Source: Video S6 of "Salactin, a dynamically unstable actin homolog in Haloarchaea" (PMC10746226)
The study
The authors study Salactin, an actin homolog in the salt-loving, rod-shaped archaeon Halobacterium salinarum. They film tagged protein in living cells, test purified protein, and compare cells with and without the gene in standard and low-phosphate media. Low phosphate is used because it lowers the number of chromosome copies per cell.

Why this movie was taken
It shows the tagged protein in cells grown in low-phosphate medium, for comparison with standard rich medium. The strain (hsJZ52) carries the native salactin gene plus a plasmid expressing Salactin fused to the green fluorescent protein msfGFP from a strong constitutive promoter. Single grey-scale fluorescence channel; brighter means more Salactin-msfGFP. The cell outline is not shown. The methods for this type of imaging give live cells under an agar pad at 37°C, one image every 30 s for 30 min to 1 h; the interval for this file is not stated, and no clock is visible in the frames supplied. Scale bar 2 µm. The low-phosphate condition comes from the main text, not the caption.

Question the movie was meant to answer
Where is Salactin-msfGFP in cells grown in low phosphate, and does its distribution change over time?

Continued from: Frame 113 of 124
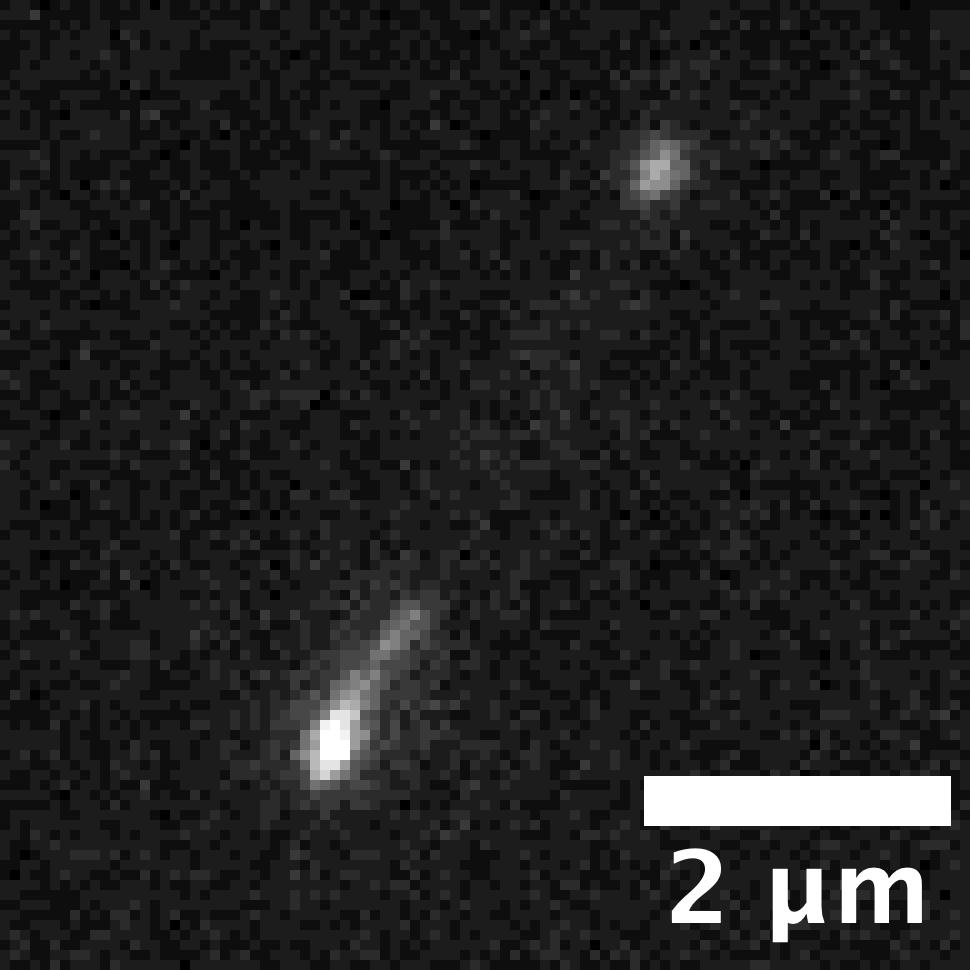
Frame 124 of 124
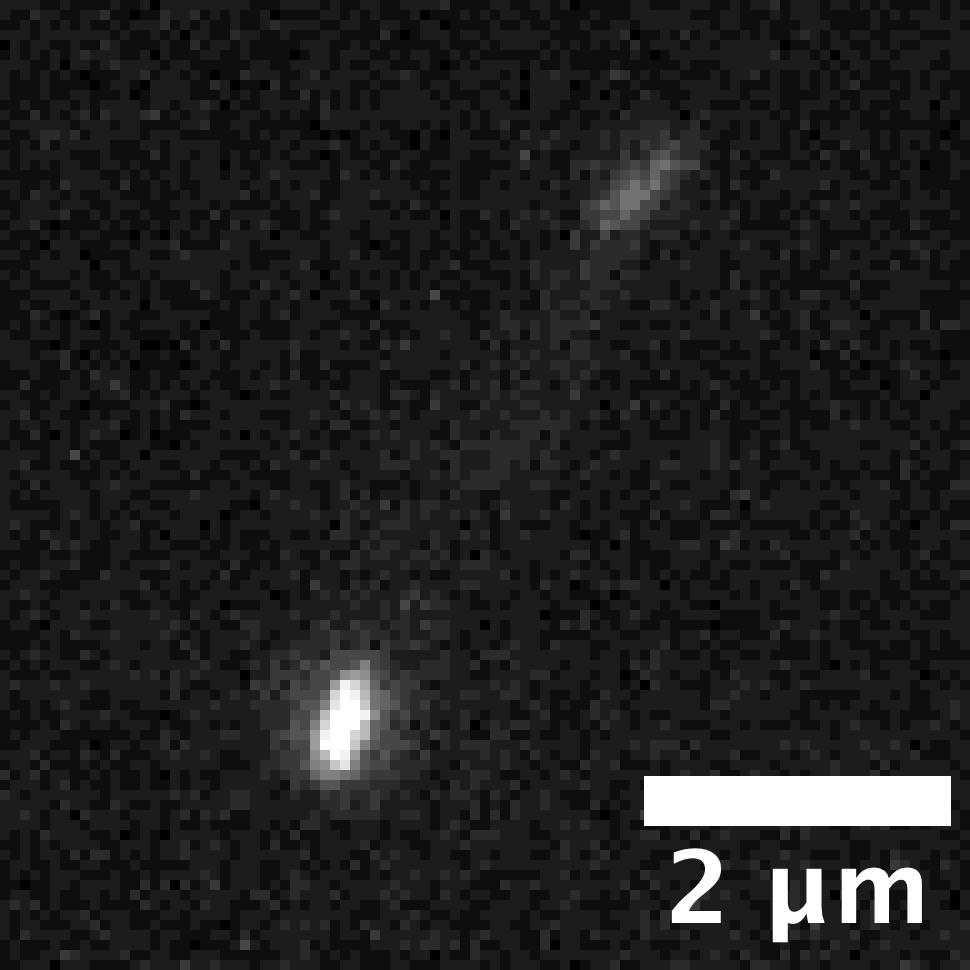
Salactin at the anchored pole collapses again, then rebuilds. The thin filament, about 1.2–1.3 µm long, first swings away from the cell's long axis, then disappears within one frame step, as diffuse Salactin rises along the cell body. The bright polar segment survives at about 0.5 µm, supporting a second, separate filament beside the lost one. It dims at the collapse, rebrightens within two frames as the haze thins, and lengthens inward to roughly 0.7 µm with its outer end fixed. Reuse of released subunits fits best, although tilt could alter its brightness.

At the opposite pole, Salactin changes from a compact spot to a dimmer streak about 0.7 µm long, its inner end 0.2–0.3 µm farther in. A filament tipping flat explains both changes, though some growth is possible.

Overall, Salactin in this cell stays mainly polar but is dynamic: filaments grow slowly inward and collapse abruptly, broadly consistent with dynamic instability. Any link to chromosome sharing cannot be judged here, because DNA is not shown.

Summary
Salactin in this presumed single rod appears to polymerise inward from the poles, with filaments growing slowly and then disassembling abruptly. Frame numbers serve as times; at the methods' 30 s interval, the movie would last about 61 min.

Short assemblies occupy both poles at frame 1. The forked pole loses one arm at frame 17. Its other arm grows to about 1.5 µm, breaks down partly at frame 31, drifts as a loose remnant, loses more than half of its remaining signal at frame 37 and vanishes at frame 43 (about 21 min). The opposite filament, anchored at its outer end, lengthens from 0.7 to 1.8 µm by frame 46 and 3.2 µm by frame 101. It gains about 0.03 µm per frame (0.06 µm per min if frames are 30 s apart) in frames 31–63 and 89–101, and about 0.01 µm per frame in between. It probably loses side-by-side partners at frames 50 and 79, then collapses at frame 102 (about 50 min); each of these losses occurs mostly or wholly within one frame step. Diffuse Salactin rises at several losses and thins as polar structures brighten, suggesting subunit recycling. A further filament collapses at frame 117, and both poles again hold short structures at the end.

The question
In this cell, Salactin-msfGFP sits mainly at the two presumed poles, as filaments or short bundles, with a faint diffuse pool between them. Its distribution clearly changes. Frames 1, 20, 46 and 89 show one polar structure extending toward mid-cell while the other disappears and later returns as a spot. Frames 101–102 show abrupt collapse of the long filament, and frames 113–124 show regrowth and another collapse.

The movie answers the question clearly for change over time, but only partly for location, because no outline confirms the poles or that this is one cell. The paper's Video S1, of the same fusion on top of the native copy, shows a similar cycle: polar filaments lengthen by about 0.1 µm per frame in two clear growth runs and collapse abruptly. The slower growth here cannot be assigned to low phosphate, because one cell is shown in each and neither the medium of Video S1 nor the frame interval of either file is confirmed.

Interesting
1. Neighbouring filaments seem to switch independently: one vanishes while its partner persists (frames 17, 50, 79, 102, 117). Bundling may not protect a filament from collapse. Moderately confident, since tilt or sliding can mimic some losses. Faster three-dimensional imaging, with intensity calibrated to filament number, would test this.

2. The remnant detached after apparent poleward loss (frames 31–43), whereas other filaments kept their outer ends fixed. A bright patch in the long filament also kept its place while the tip grew past it (frames 80–101), so growth is probably at the inner end. A polar anchor may hold the other end, and its loss may precede final breakdown. Low to moderate confidence, from one detachment. Bleached marks would reveal which end gains and loses subunits; deleting candidate polar partners would test anchoring.

3. The poles were unequal: one kept a filament and gained bright segments after losses (frames 89, 113), while the other rarely extended one. Growth at the first pole roughly doubled after the other pole's filament broke down at frame 31. The poles may compete for a limited subunit pool, or differ in nucleating ability. Speculative, because growth later slowed and recovered while the other pole held no filament or only a small spot. Comparing both poles and total signal across many cells at titrated expression, including native-level fusions, would separate these.

